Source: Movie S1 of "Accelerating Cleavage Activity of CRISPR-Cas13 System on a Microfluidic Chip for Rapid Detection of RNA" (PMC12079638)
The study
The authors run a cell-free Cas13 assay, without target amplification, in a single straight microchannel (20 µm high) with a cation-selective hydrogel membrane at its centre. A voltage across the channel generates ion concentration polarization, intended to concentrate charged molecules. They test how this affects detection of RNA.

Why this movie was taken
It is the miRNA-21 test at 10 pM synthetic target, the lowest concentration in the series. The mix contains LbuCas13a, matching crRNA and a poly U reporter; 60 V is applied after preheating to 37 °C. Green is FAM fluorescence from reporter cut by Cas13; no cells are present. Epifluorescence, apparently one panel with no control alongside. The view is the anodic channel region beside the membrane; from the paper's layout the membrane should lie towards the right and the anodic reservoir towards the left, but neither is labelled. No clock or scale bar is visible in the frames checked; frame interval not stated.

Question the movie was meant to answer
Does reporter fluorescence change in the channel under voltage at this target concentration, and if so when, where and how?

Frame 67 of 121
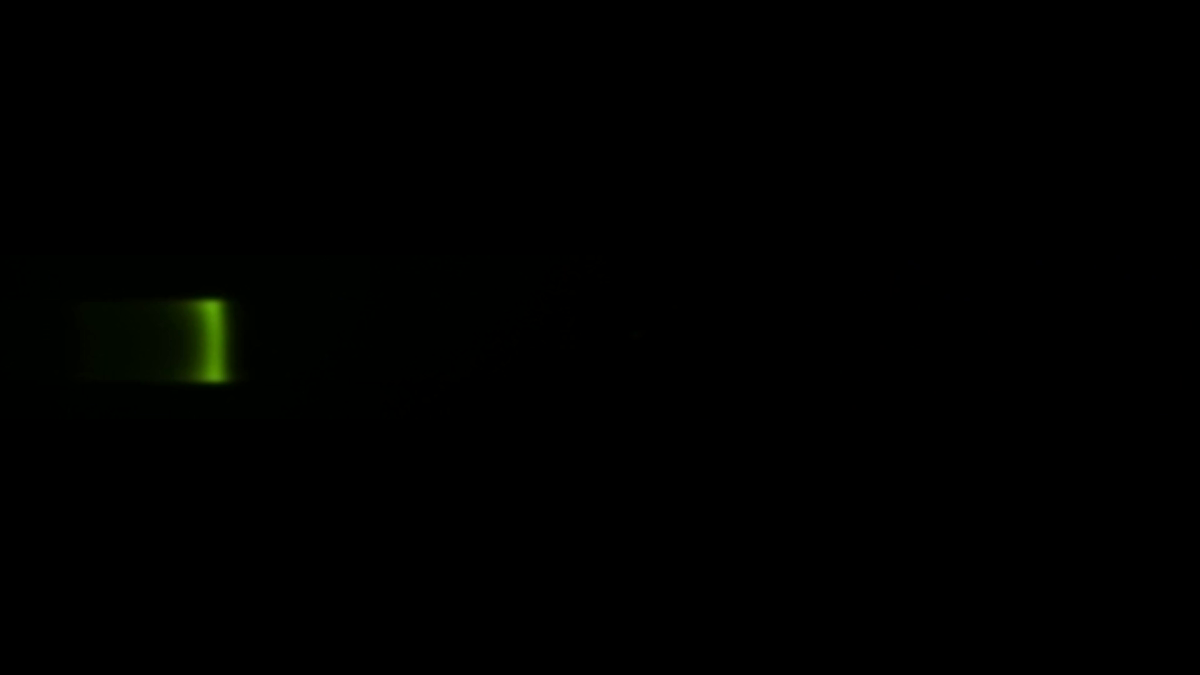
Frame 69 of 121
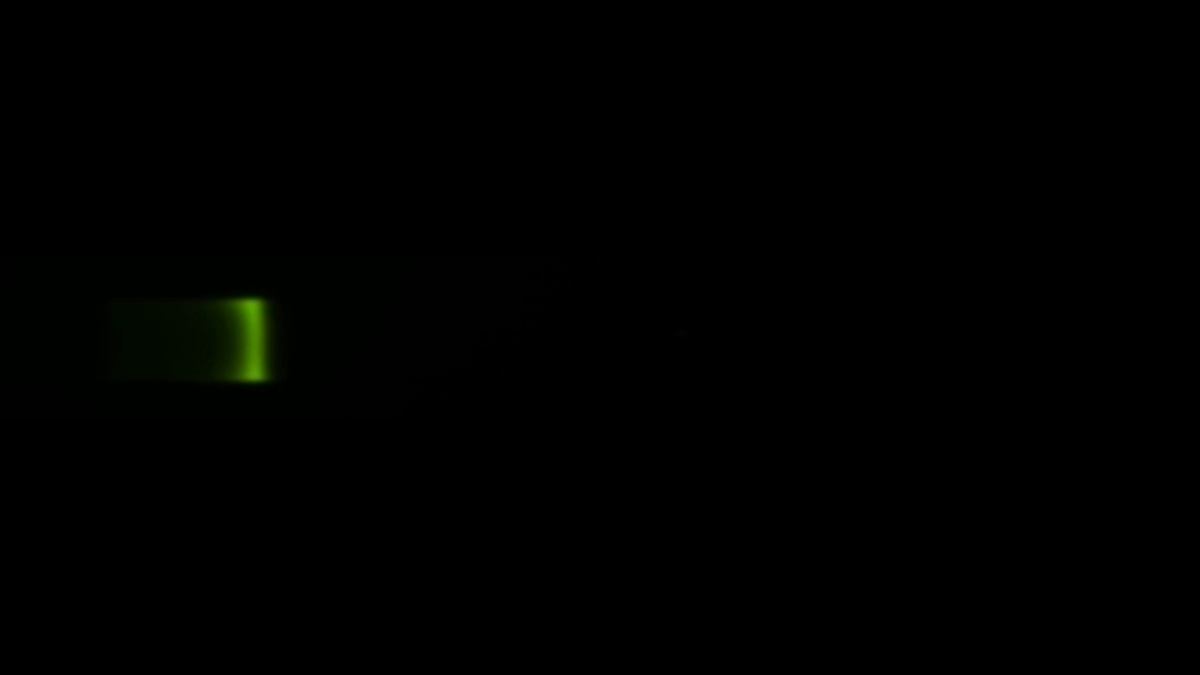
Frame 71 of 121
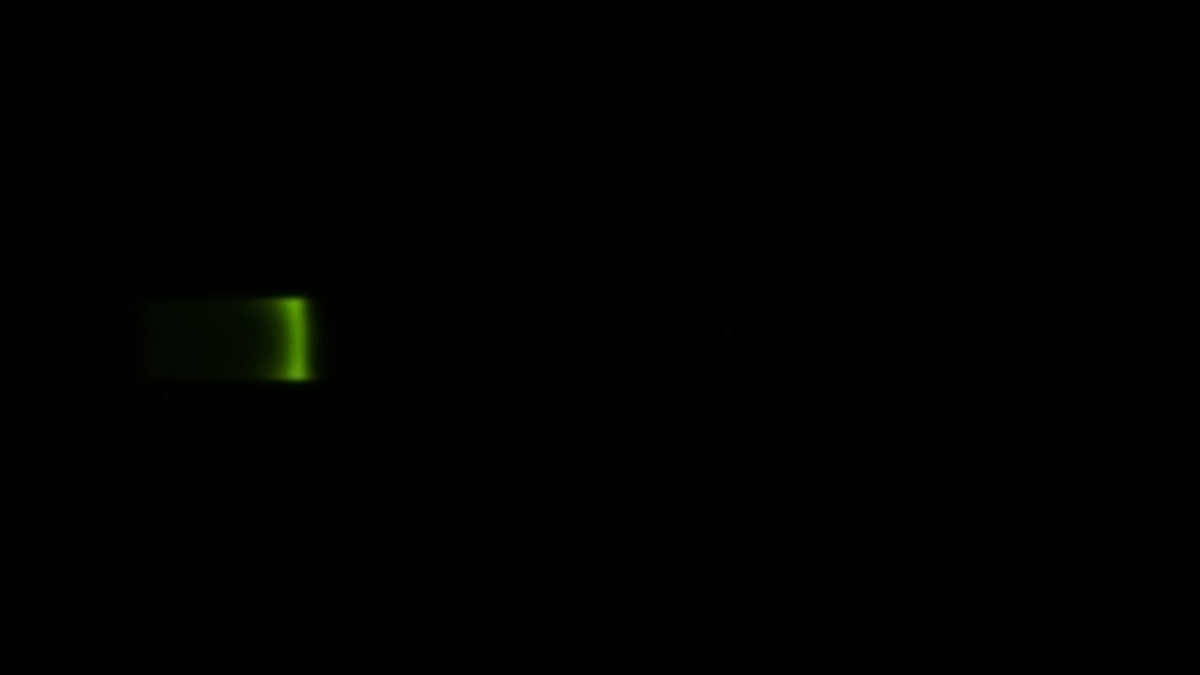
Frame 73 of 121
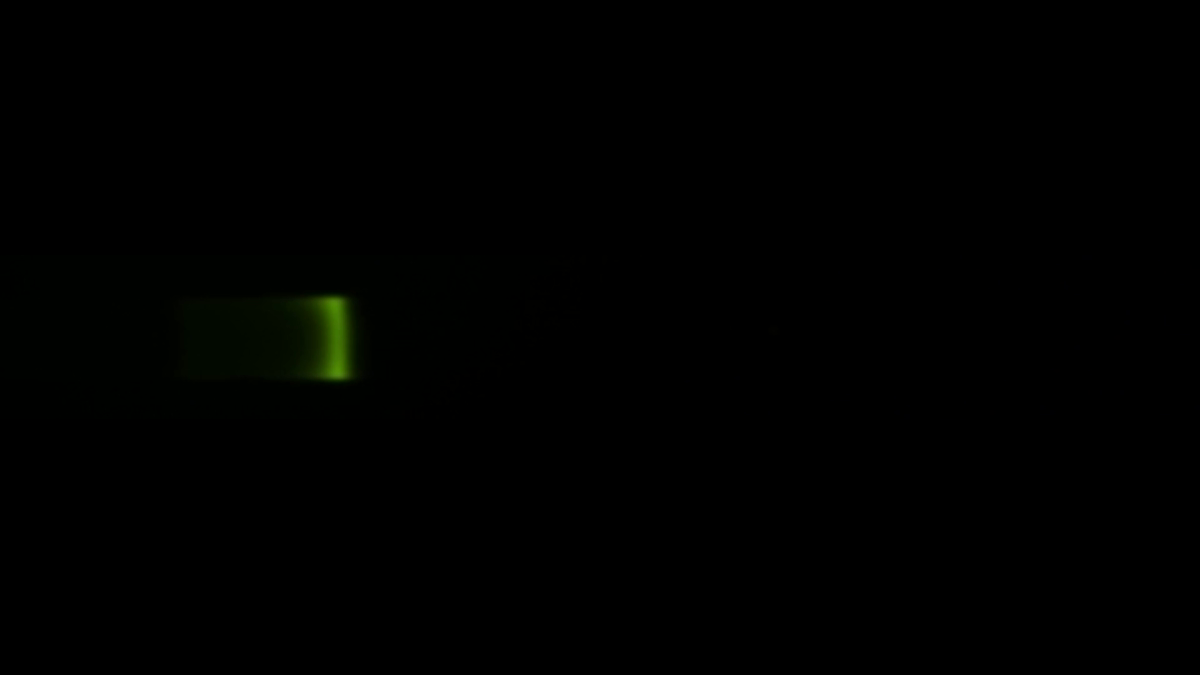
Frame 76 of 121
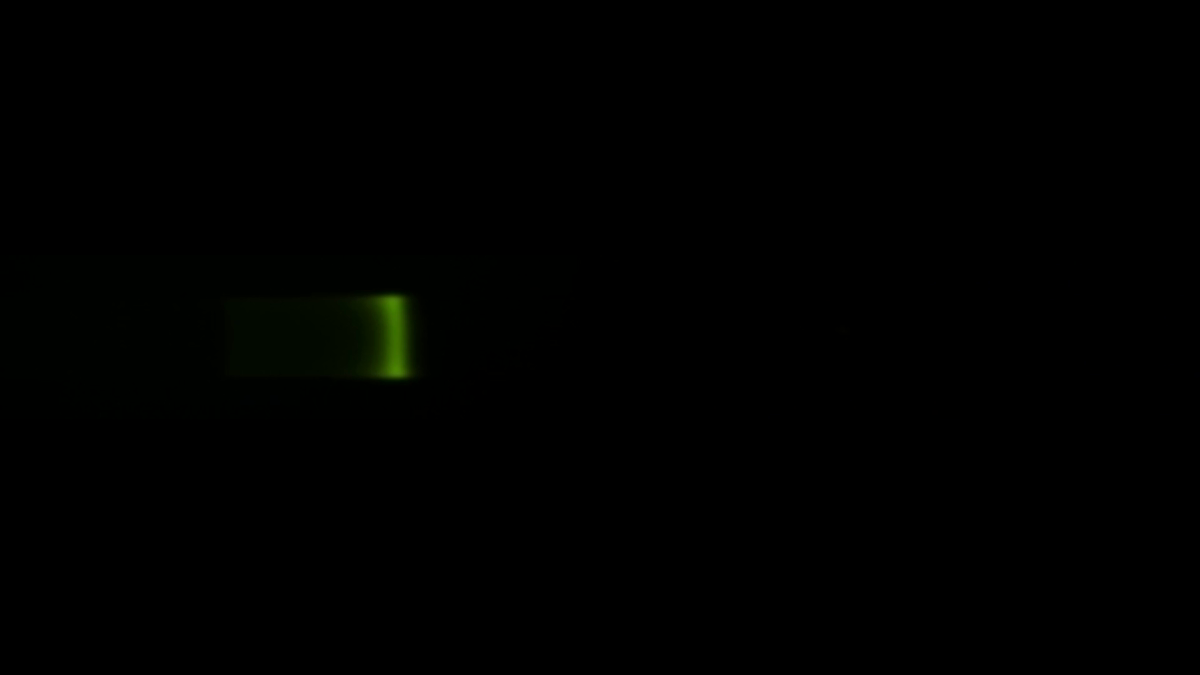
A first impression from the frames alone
The dim zone lengthens at a near-constant rate while the plug's own speed changes more than fourfold. Seen: my rough contact-sheet readings put the plug-to-edge gap at about 0.16 of the view width at frame 69, 0.18 at 76, 0.24 at 90 and 0.29 at 104. That is roughly 0.004 per frame throughout, perhaps a little less at the end. Over the same span the plug's speed, measured against the fixed speck or with the stage at rest, goes from about 0.003 to about 0.012 of the view per frame. The edge therefore keeps a fixed extra speed on top of a plug speed that varies. Inference: a fall in field or current should slow the separation of two anion fronts as well, and a changed frame interval should scale both. A steady gap rate with a variable common speed points instead to a change in the bulk flow that carries plug and zone together. The notes attributed the slowing mainly to rising resistance or a balance point, so this would change that reading. It would also make the gap a steadier measure of electromigration or material accumulation than plug position.

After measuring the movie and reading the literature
Glowing zone stretches steadily while its drift varies
In one movie of a chip that gathers charged molecules with a voltage, the faint glowing zone ahead of the bright band kept lengthening at about 9 micrometres per second for about 24 seconds while the band's own drift almost tripled, which points to, but does not prove, a change in liquid flow.

No current trace, flow tracer or pressure test exists for this experiment, and the other two movies cannot test the claim. What follows rests on one plug, one recovery of speed, 1 of 3 movies.

When voltage drives this chip, dye collects in a bright plug that creeps toward the anode, and a dim, flat-topped zone with a sharp outer edge spreads ahead of it. The question was whether the zone lengthens steadily while the plug changes speed.

For about 24 frames it does. Against the fixed speck the plug slows from 18 px/frame to 2.5 and recovers to 12. Between frames 64-76 and 76-88 its speed rises 2.8-fold, while gap growth goes from 3.67 to 3.57 px/frame, about 9 µm/s. Five ways of placing the edge give a fall of 3 to 19%, never a rise; a synthetic edge moving in proportion to plug speed was detected. The stage moved uniformly, so recording rate did not change.

Much of the wider claim fails. The first reader's gaps were too large (true 0.12 to 0.23 of the view). After frame 100 growth roughly halves while plug speed stays at 12. In frames 44-62 growth appears to fall with the plug, from about 5 to under 1 px/frame. The edge lies in the dim border for much of that time, so those values are unreliable, but they do not support a constant rate. The slowing itself is therefore untested; only the recovery is measured.

Liquid flow should shift both fronts alike, so their separation should isolate electromigration or supply. On that inference the recovery was a flow change. The plug's bow reverses while slow and returns with recovery (r=0.84-0.92), as a changing flow profile would give, though electric force also shapes such bands (PMC5739909). In Movies S2 and S3 bow and speed mostly decline together, which is weak support; Movie S3 shows a brief stall too. A slow current decline with a separate flow change, or compensating changes, would fit as well. Whether resistance caused the slowing cannot be decided here.

The paper attributes plug motion to depletion-zone growth and an imbalance of electroosmosis and electrophoresis, and models a pressure term. Figs 2B and S4A show the dim zone unlabelled; S5 and S8 do not address it. Growing separation of concentrated species is known (PMC4721744). What remains is one measured case of growth uncoupled from drift, of modest interest.

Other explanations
1. Field or current fell and then recovered (about 15%). For: measured gap rate falls from about 5 to under 1 px/frame as the plug slows in frames 44-62 (unreliable frames). Against: gap rate does not rise during recovery in any of five edge definitions, and the positive control shows it would be seen.

2. Both: falling current contributed to the slowing and to the late halving of gap rate, and a separate flow change to the recovery; or field, wall charge and pressure changed together and compensated (about 25%). Not excluded.

3. Edge-tracking or illumination artefact (about 7%). For: it spoils frames 52-63 and 89-94, and definitions differ by up to 20%. Against: positive control recovered.

4. Stage or frame-interval artefact (about 3%). Against: speck at constant 23.02 px/frame; slowing starts before the stage moves at 62 and recovery passes smoothly through the stop at 88-89.

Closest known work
Nearest, opened by keyword passages: PMC4721744. Same: a Nafion ICP device where concentrated species separate by mobility and their separation grows with time. Differs: minutes-long, labelled mixed species, convergent channel; in the passages read no comparison with plug speed.

PMC5739909 (opened by passages). Same: ICP band shape explained by coupled electric force and induced backflow, with near-wall protrusions. Differs: no receding plug and no leading haze in the passages read.

PMC8401646: opened, no matching passages. PMC10134142: listing only.

Left as new: one measured case of gap growth uncoupled from plug drift. That bulk flow shifts all zones alike is established electrophoresis knowledge, not from a paper opened here. No match in seven searches, which cover only open papers' titles and abstracts.

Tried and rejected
- Sharp-gradient edge tracker before frame 63: unstable on graded haze.
- Thresholds at frames 52-63: edge in dim border, 17-22 px jump between frames 62 and 64.
- 64-112 fits at 5 grey levels: rms 18 px, haze drops below threshold near 89.
- Haze-edge curvature: too noisy.
- S3 haze gap: faint and clipped. S2: no measurable haze.
- My earlier statement that the gap rate held within 4%: rejected, since it depends on edge definition (3-19% fall).
- My earlier estimate that a 4% field change is too small to matter: dropped, local field and mobility unknown.

